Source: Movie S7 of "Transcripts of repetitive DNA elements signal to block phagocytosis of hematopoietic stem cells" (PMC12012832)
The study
The authors film living zebrafish embryos to ask how macrophages treat newly formed hematopoietic stem and progenitor cells (HSPCs). After contact, a macrophage may engulf an HSPC completely ("dooming") or take a small portion of it without killing it ("grooming"). They test surface signals and drugs that might affect this.

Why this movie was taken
It is the vehicle (DMSO) control for embryos given CM272, a G9a/DNMT inhibitor (Movie S8). Blue: mpeg1, macrophages; red: runx1+23:mCherry, HSPCs; green: isg15 reporter (interferon-stimulated gene 15). Single view. The related figure describes treatment from 2 days post-fertilization and imaging of the caudal hematopoietic tissue at 3 days; the movie legend does not give the age or region. The printed clock runs from 0 to about 1 h 25 min over 22 frames, so about 4 min apart. Scale bar 100 µm.

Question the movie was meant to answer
Without the drug, where are the three labels found, and how do macrophages and HSPCs behave over time?

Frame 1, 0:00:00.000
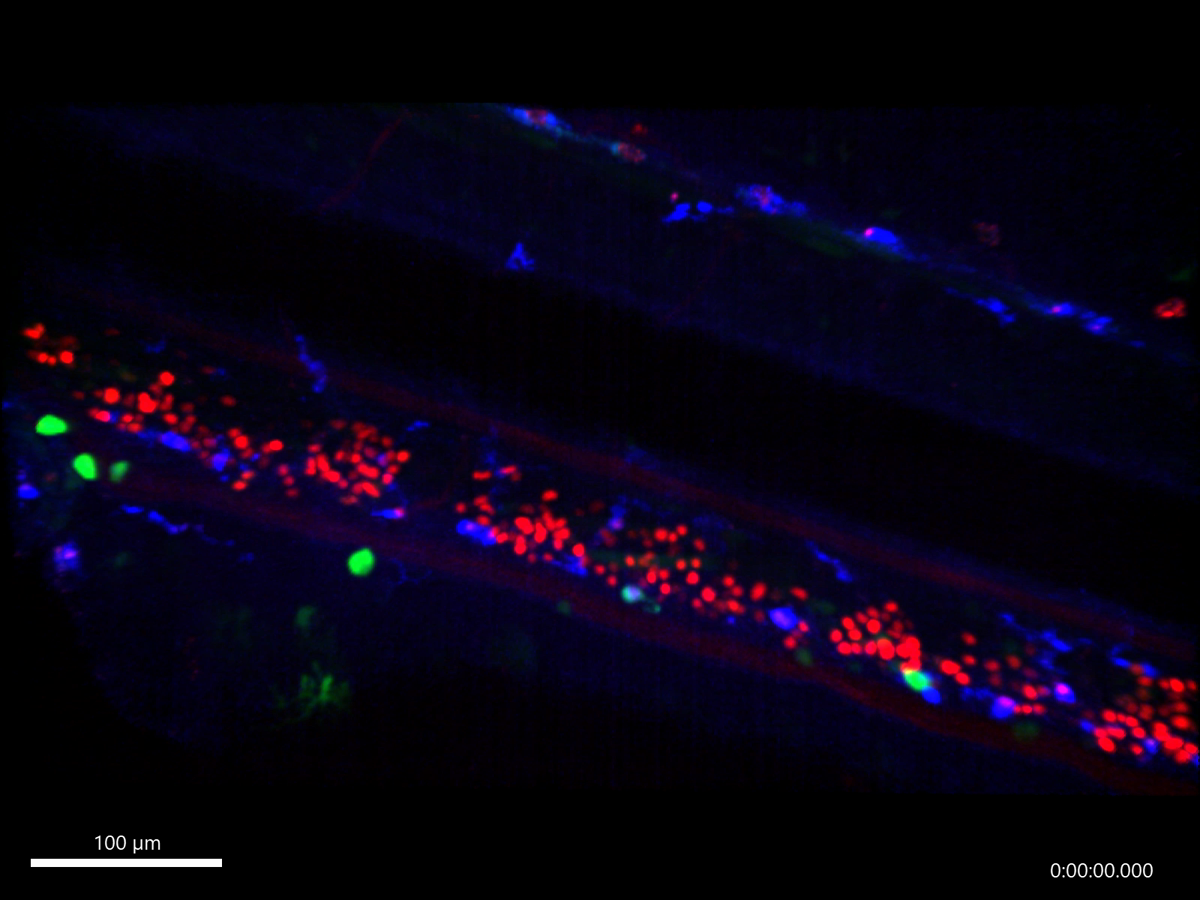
The frame shows a zebrafish embryo's tail, and the dense band of runx1+23:mCherry cells along its ventral side is almost certainly the caudal hematopoietic tissue. It lies between two vessels that carry a faint mCherry haze, probably the caudal artery under the notochord and the caudal vein below. HSPCs born from the dorsal aorta lodge in this vascular niche and expand there, while macrophages scan their surfaces and sometimes take up HSPC material [PMC9524573]. CM272 inhibits G9a and DNMTs, which silence chromatin, and it induces interferon-stimulated genes in blood cancer cells [PMC5458547], a possible reason for including the isg15 reporter. This vehicle embryo sets the baseline.

At the start the niche is well stocked: HSPCs sit in clusters of small, round, mostly intact cells, with mpeg1 macrophages wedged between them and along the ventral edge. Other macrophages are strung along the dorsal side of the tail, probably above the neural tube. Several carry mCherry spots, perhaps ingested HSPC material, although overlap in a single view cannot prove uptake and mCherry may be expressed elsewhere. The isg15 reporter is bright in only a few scattered cells, mostly ventral. One beside the ventral vessel overlaps mpeg1 and also weak mCherry, perhaps a macrophage holding HSPC material; another abuts a macrophage and an HSPC cluster. Most HSPCs show none detectable.

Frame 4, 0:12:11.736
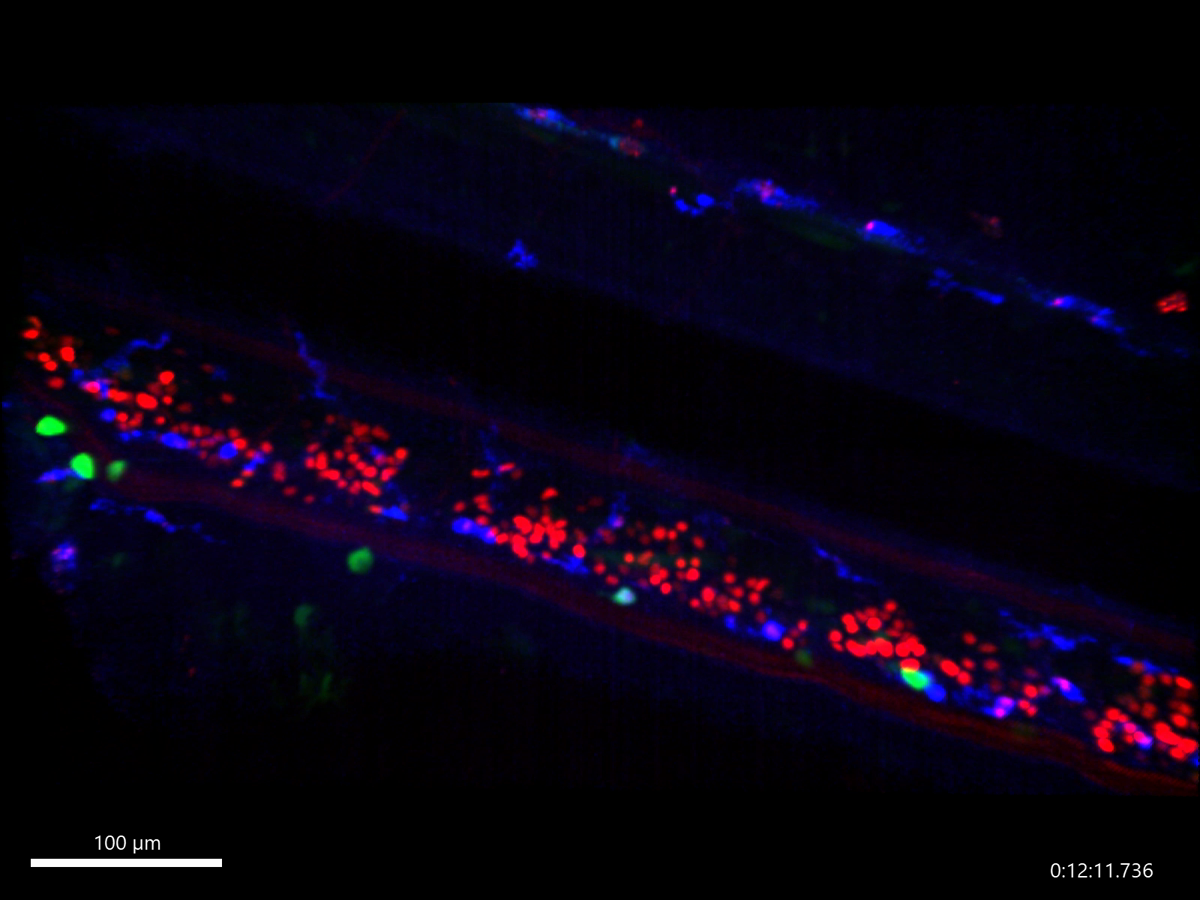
Macrophages are surveying the niche by moving and extending processes, while most HSPCs stay lodged and blood flows past them. Thin mCherry streaks cross the dorsal vessel at about 4 min and the posterior ventral vessel at 12 min; they are most likely circulating mCherry cells drawn out by fast movement during the scan, so the compact clusters between the vessels are lodged, not drifting.

At the anterior end, a macrophage that was barely visible near the dorsal side of the niche stretches over 12 minutes into a process roughly 50 µm long, reaching toward an HSPC cluster. A bright mCherry cell that was not there earlier now overlaps mpeg1 signal beside it. This fits actin-driven probing followed by contact or early uptake, but an HSPC lying above or below would look the same, so neither grooming nor dooming is shown.

Just ventral to the niche, a rounded macrophage elongates until it abuts an isg15-positive cell. Below a more posterior cluster, an mCherry spot that overlapped a macrophage now lies beside one, perhaps released cargo or simply a neighbouring cell.

No new isg15 cells appear. One ventral cell falls to about half its signal and a nearby branched cell dims more; the faint tissue signal around the branched cell falls with it, so that region is probably slipping out of the imaged depth, rather than shutting interferon signalling down.

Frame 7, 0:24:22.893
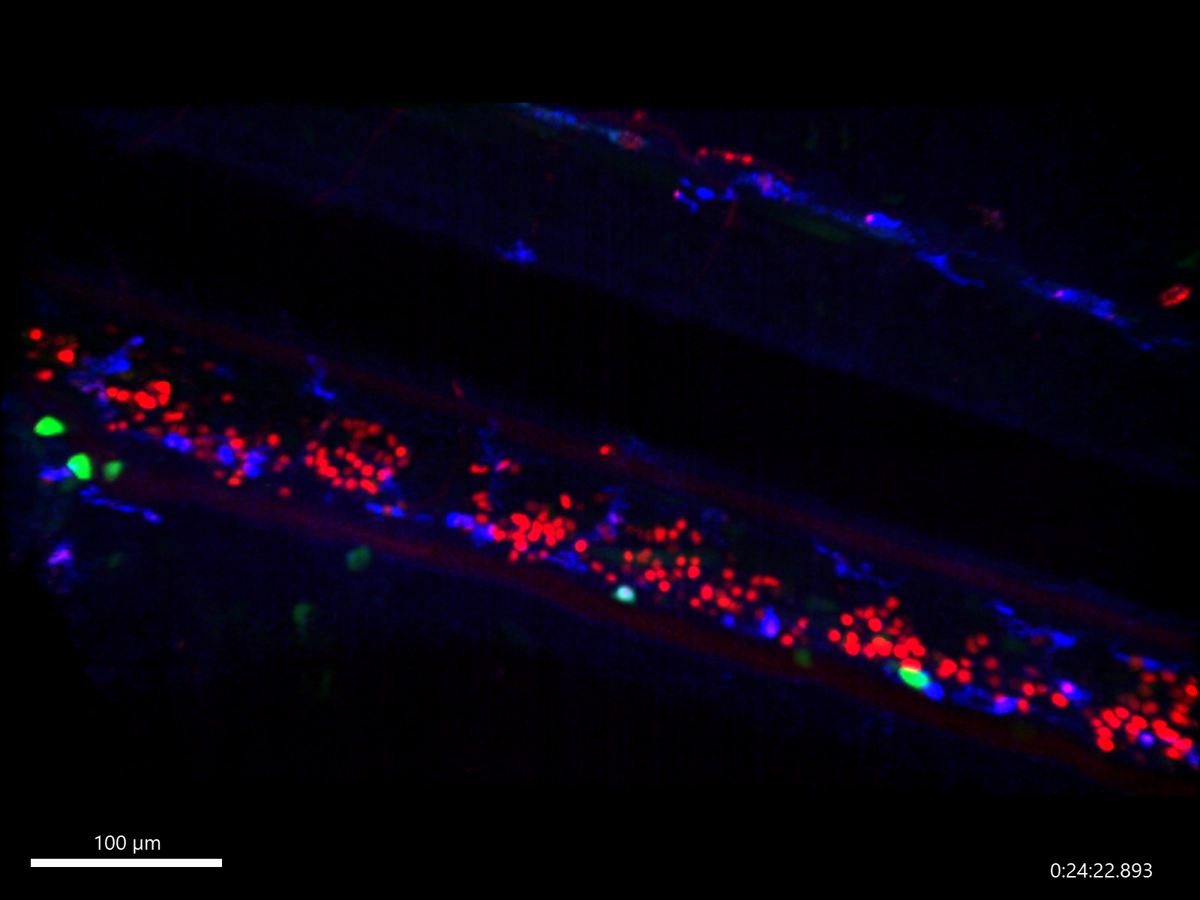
Macrophages continue to patrol a niche that is mostly still, with contacts that form and dissolve within minutes. The anterior macrophage draws its long process back into a thicker, branched body, probably by actomyosin contraction. The bright mCherry cell overlapping it at 12 minutes is gone four minutes later, leaving weak mCherry signal there. That is very fast for digestion, so the HSPC more likely moved or lay at another depth, which weakens the earlier suggestion of uptake. The macrophage ventral to the niche loses its posterior tail while its body moves anteriorly, as in crawling.

Under the rounded HSPC cluster, another macrophage now reaches up to an HSPC at the edge, a possible new contact.

A row of mCherry cells appears along the dorsal margin only in this last frame, while a faint mCherry line joins the dorsal margin to the deeper tail. Both fit cells carried by blood, the line probably marking an intersegmental vessel; most niche HSPCs remain lodged.

No new isg15 cells appear. The anterior and posterior niche cells stay bright, but the isolated ventral cell has lost about three quarters of its signal, and the tissue around the more ventral cells keeps fading too. Focus loss therefore explains the decline better than a change in interferon signalling, and reporting is not spreading in this control.

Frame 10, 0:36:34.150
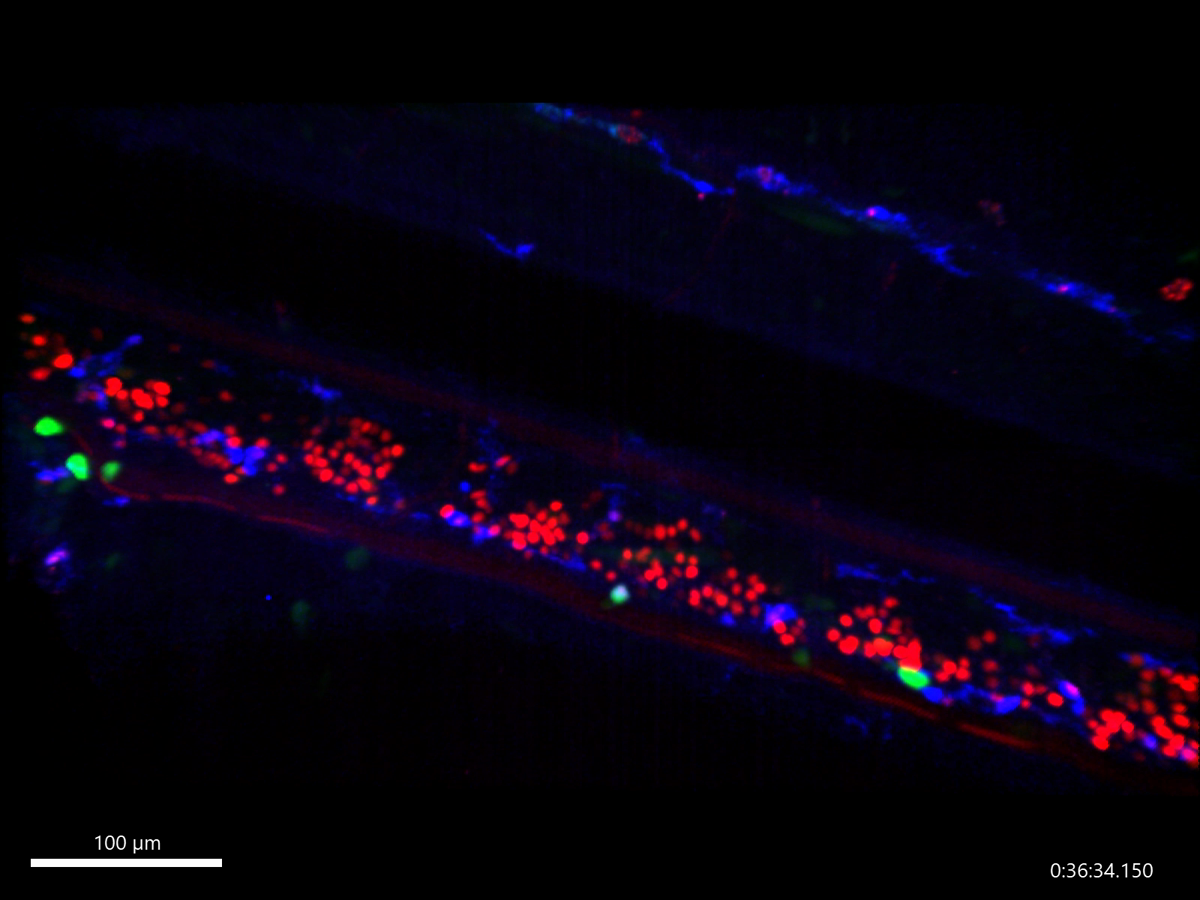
Macrophages keep remodelling beside a niche whose HSPCs mostly stay put while blood flows past. Bright mCherry streaks run along much of the ventral vessel, probably the caudal vein, in this last frame, a stronger burst of passing cells than at 12 minutes. The dorsal mCherry row is gone four minutes after it appeared, which strengthens the idea that it was in a vessel.

The macrophage ventral to the niche shortens steadily to a small remnant, by retraction or leaving the focal plane, while a dorsal-margin macrophage stretches along the margin. Beneath the rounded cluster, the earlier mpeg1 contact fades and the cluster remains, so no engulfment is evident. A bright mCherry cell newly abuts a macrophage just posterior to it, probably a fresh encounter. Between two posterior clusters, bright mCherry cells gather against another macrophage at 28 to 32 min and fewer remain at 37, again without clear uptake.

No new isg15 cells appear, and the isolated ventral one is now close to background as its surroundings dim, probably a focus loss. The cell overlapping mpeg1 keeps its isg15 and mCherry signals while it briefly elongates and rounds up, as a motile macrophage might.

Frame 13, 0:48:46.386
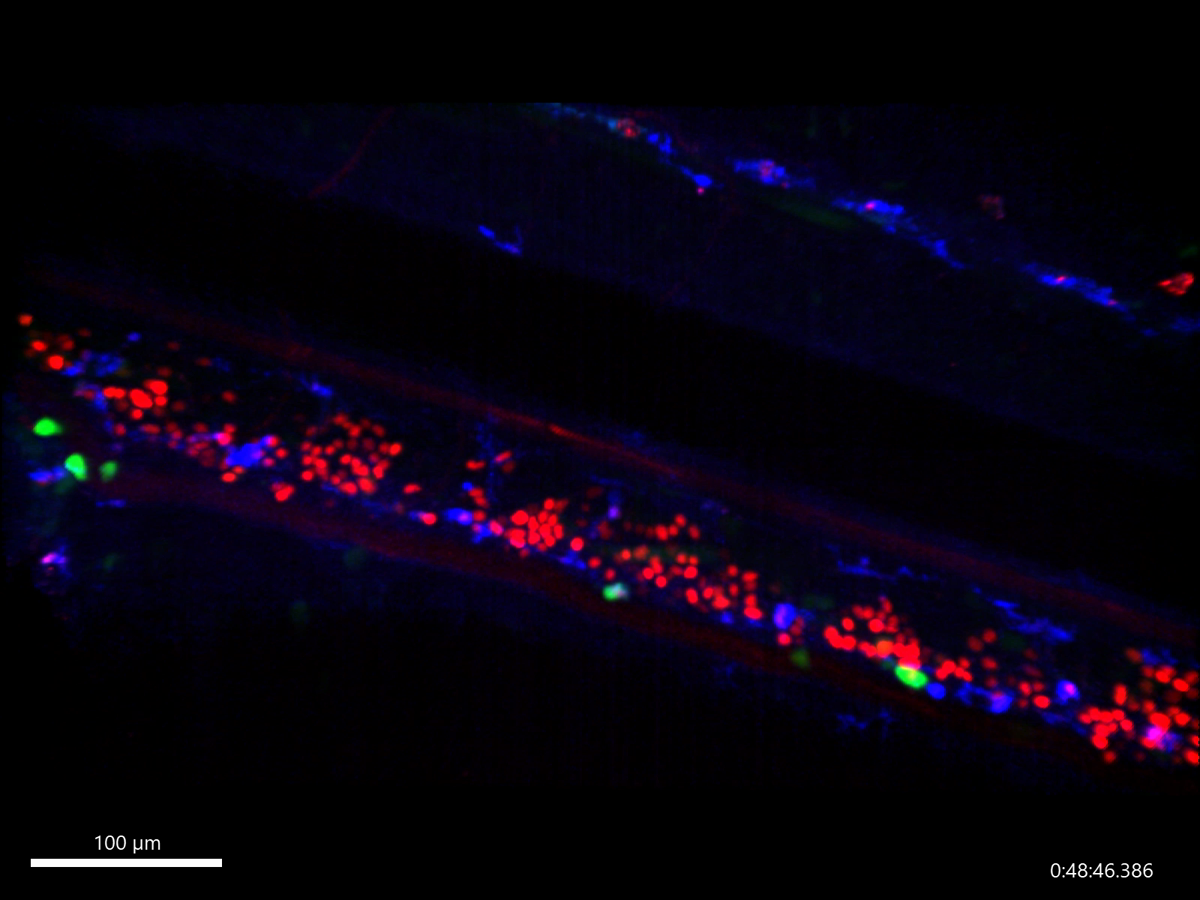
The niche looks stable, with macrophages breaking contact as well as making it. The bright mCherry cell that had met a macrophage beneath the rounded cluster shifts roughly 9 µm anteriorly and stays intact as a gap opens between them, so that meeting did not end in engulfment. A small bite cannot be excluded. Its path now takes it onto the edge of a second, fainter macrophage lying just anterior, a new contact or overlap. The anterior macrophage withdraws its remaining dorsal process, while its posterior neighbour gathers into a compact body.

Near the posterior end, a macrophage bearing an mCherry spot stretches and then rounds up with the spot still inside its outline, which favours carried cargo over chance overlap. Farther posterior, mCherry and mpeg1 overlap more strongly from 40 minutes onward, a candidate uptake, though depth remains unresolved.

Streaks appear along the dorsal vessel, probably the caudal artery, and a bright one in what is likely an intersegmental vessel at 45 min, strengthening the circulation reading. No additional cells switch on isg15.

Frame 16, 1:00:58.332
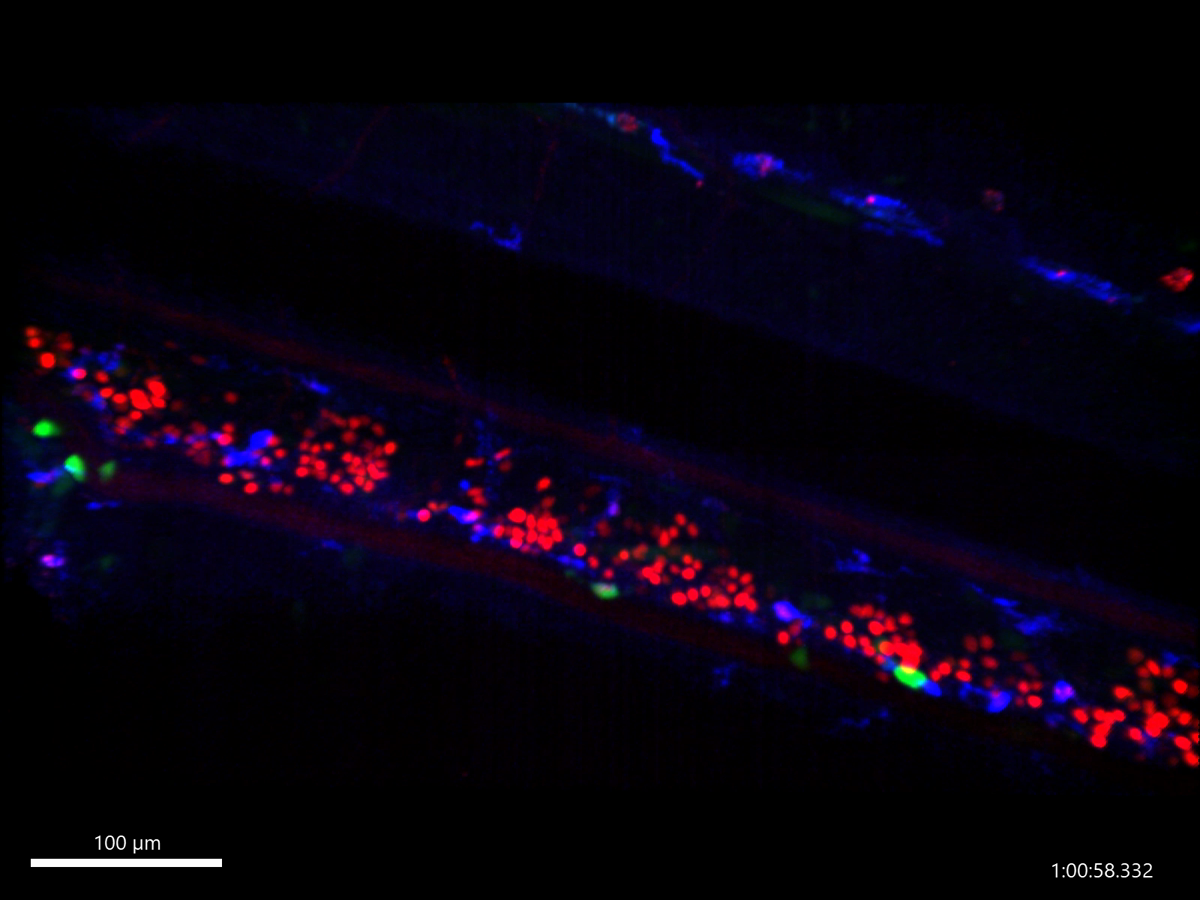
Macrophages keep sampling the niche, and the HSPCs beside them mostly survive the encounter. At the posterior end, the overlap I called a candidate uptake thins and separates over these 12 minutes, leaving bright, round HSPCs in the cluster; that argues for passing contact or overlap in depth rather than dooming, though a small bite remains possible. The HSPC beneath the rounded cluster likewise lies over the second macrophage in all three frames yet stays bright and round. Near the posterior end, the macrophage bearing an mCherry spot keeps it, further supporting carried cargo. Another, more anterior, extends a short posterior process while weak mCherry signal it has held since the start stays within its body.

HSPCs are not wholly fixed: a dim one appears to shift roughly 8 µm dorsally and anteriorly out of the rounded cluster, probably by crawling.

The isg15-positive cell overlapping mpeg1 flattens along the ventral vessel and reaches anteriorly, still with mCherry inside its outline, consistent with a motile macrophage carrying cargo. Streaks return to that vessel briefly, so flow continues. No additional cell turns on isg15, and a ventral cell at the anterior end begins to dim together with the tissue around it.

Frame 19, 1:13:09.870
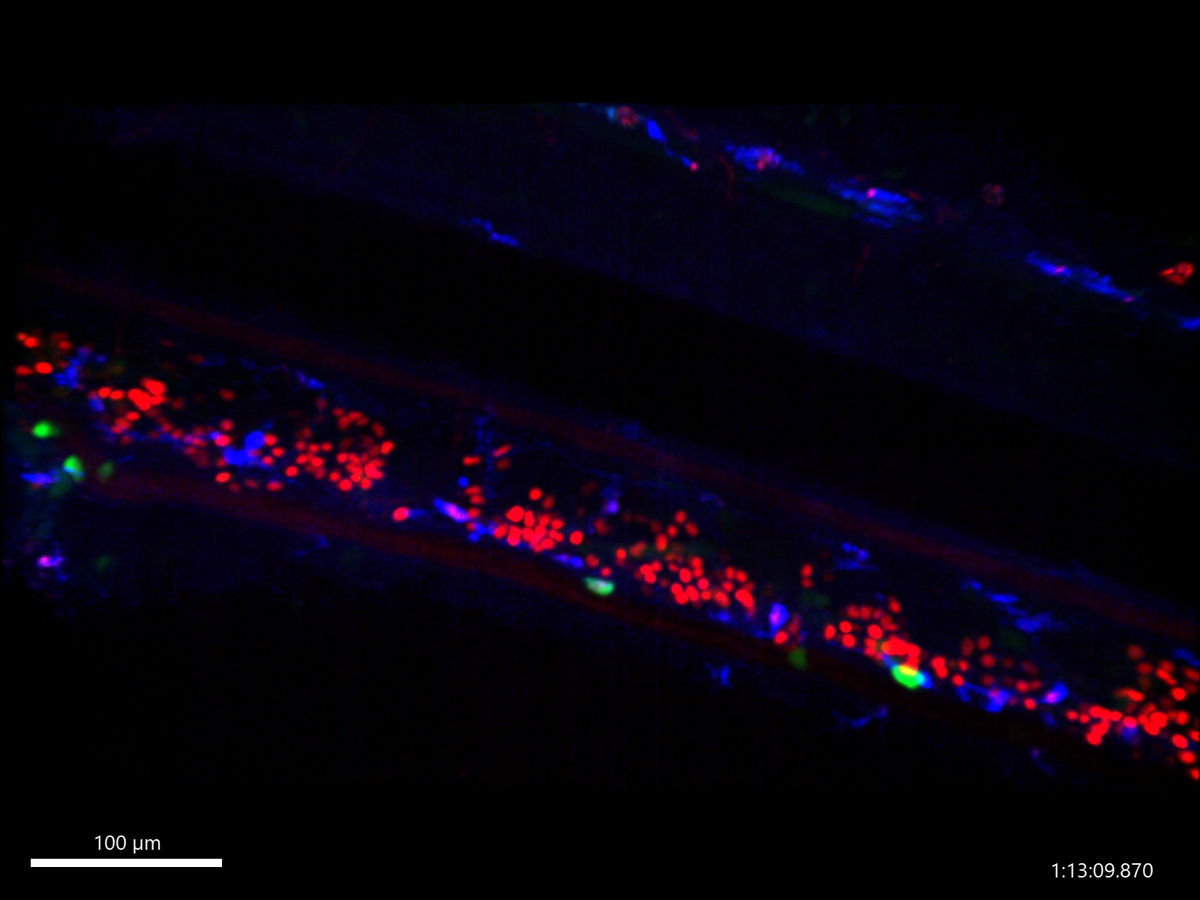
HSPCs move past macrophages in the untreated niche without being consumed, and macrophages keep the mCherry material they carry. The bright HSPC beneath the rounded cluster moves a further 13 µm or so anteriorly, faster in its last two steps, suggesting active crawling. It crosses the second, nearly stationary macrophage and emerges intact on its anterior side, with the mpeg1 signal now behind it. After two macrophage encounters it has not been doomed, though a small bite could be missed.

The macrophage with weak mCherry inside withdraws its posterior process and lengthens dorsoventrally; its mCherry stays within the changing outline, which favours ingested cargo. The more posterior cargo-bearing macrophage also changes shape and keeps its mCherry.

Between two posterior clusters, an mCherry cell appears in a formerly empty dorsal gap, stays, and is joined by a second. These may be HSPCs settling from blood or migrating into the plane. Transient vessel streaks show that flow continues.

No new isg15 cells appear, and those at the anterior ventral end keep dimming as that tissue leaves focus. The cell overlapping mpeg1 shifts back and forth beside the vessel, keeping its mCherry.

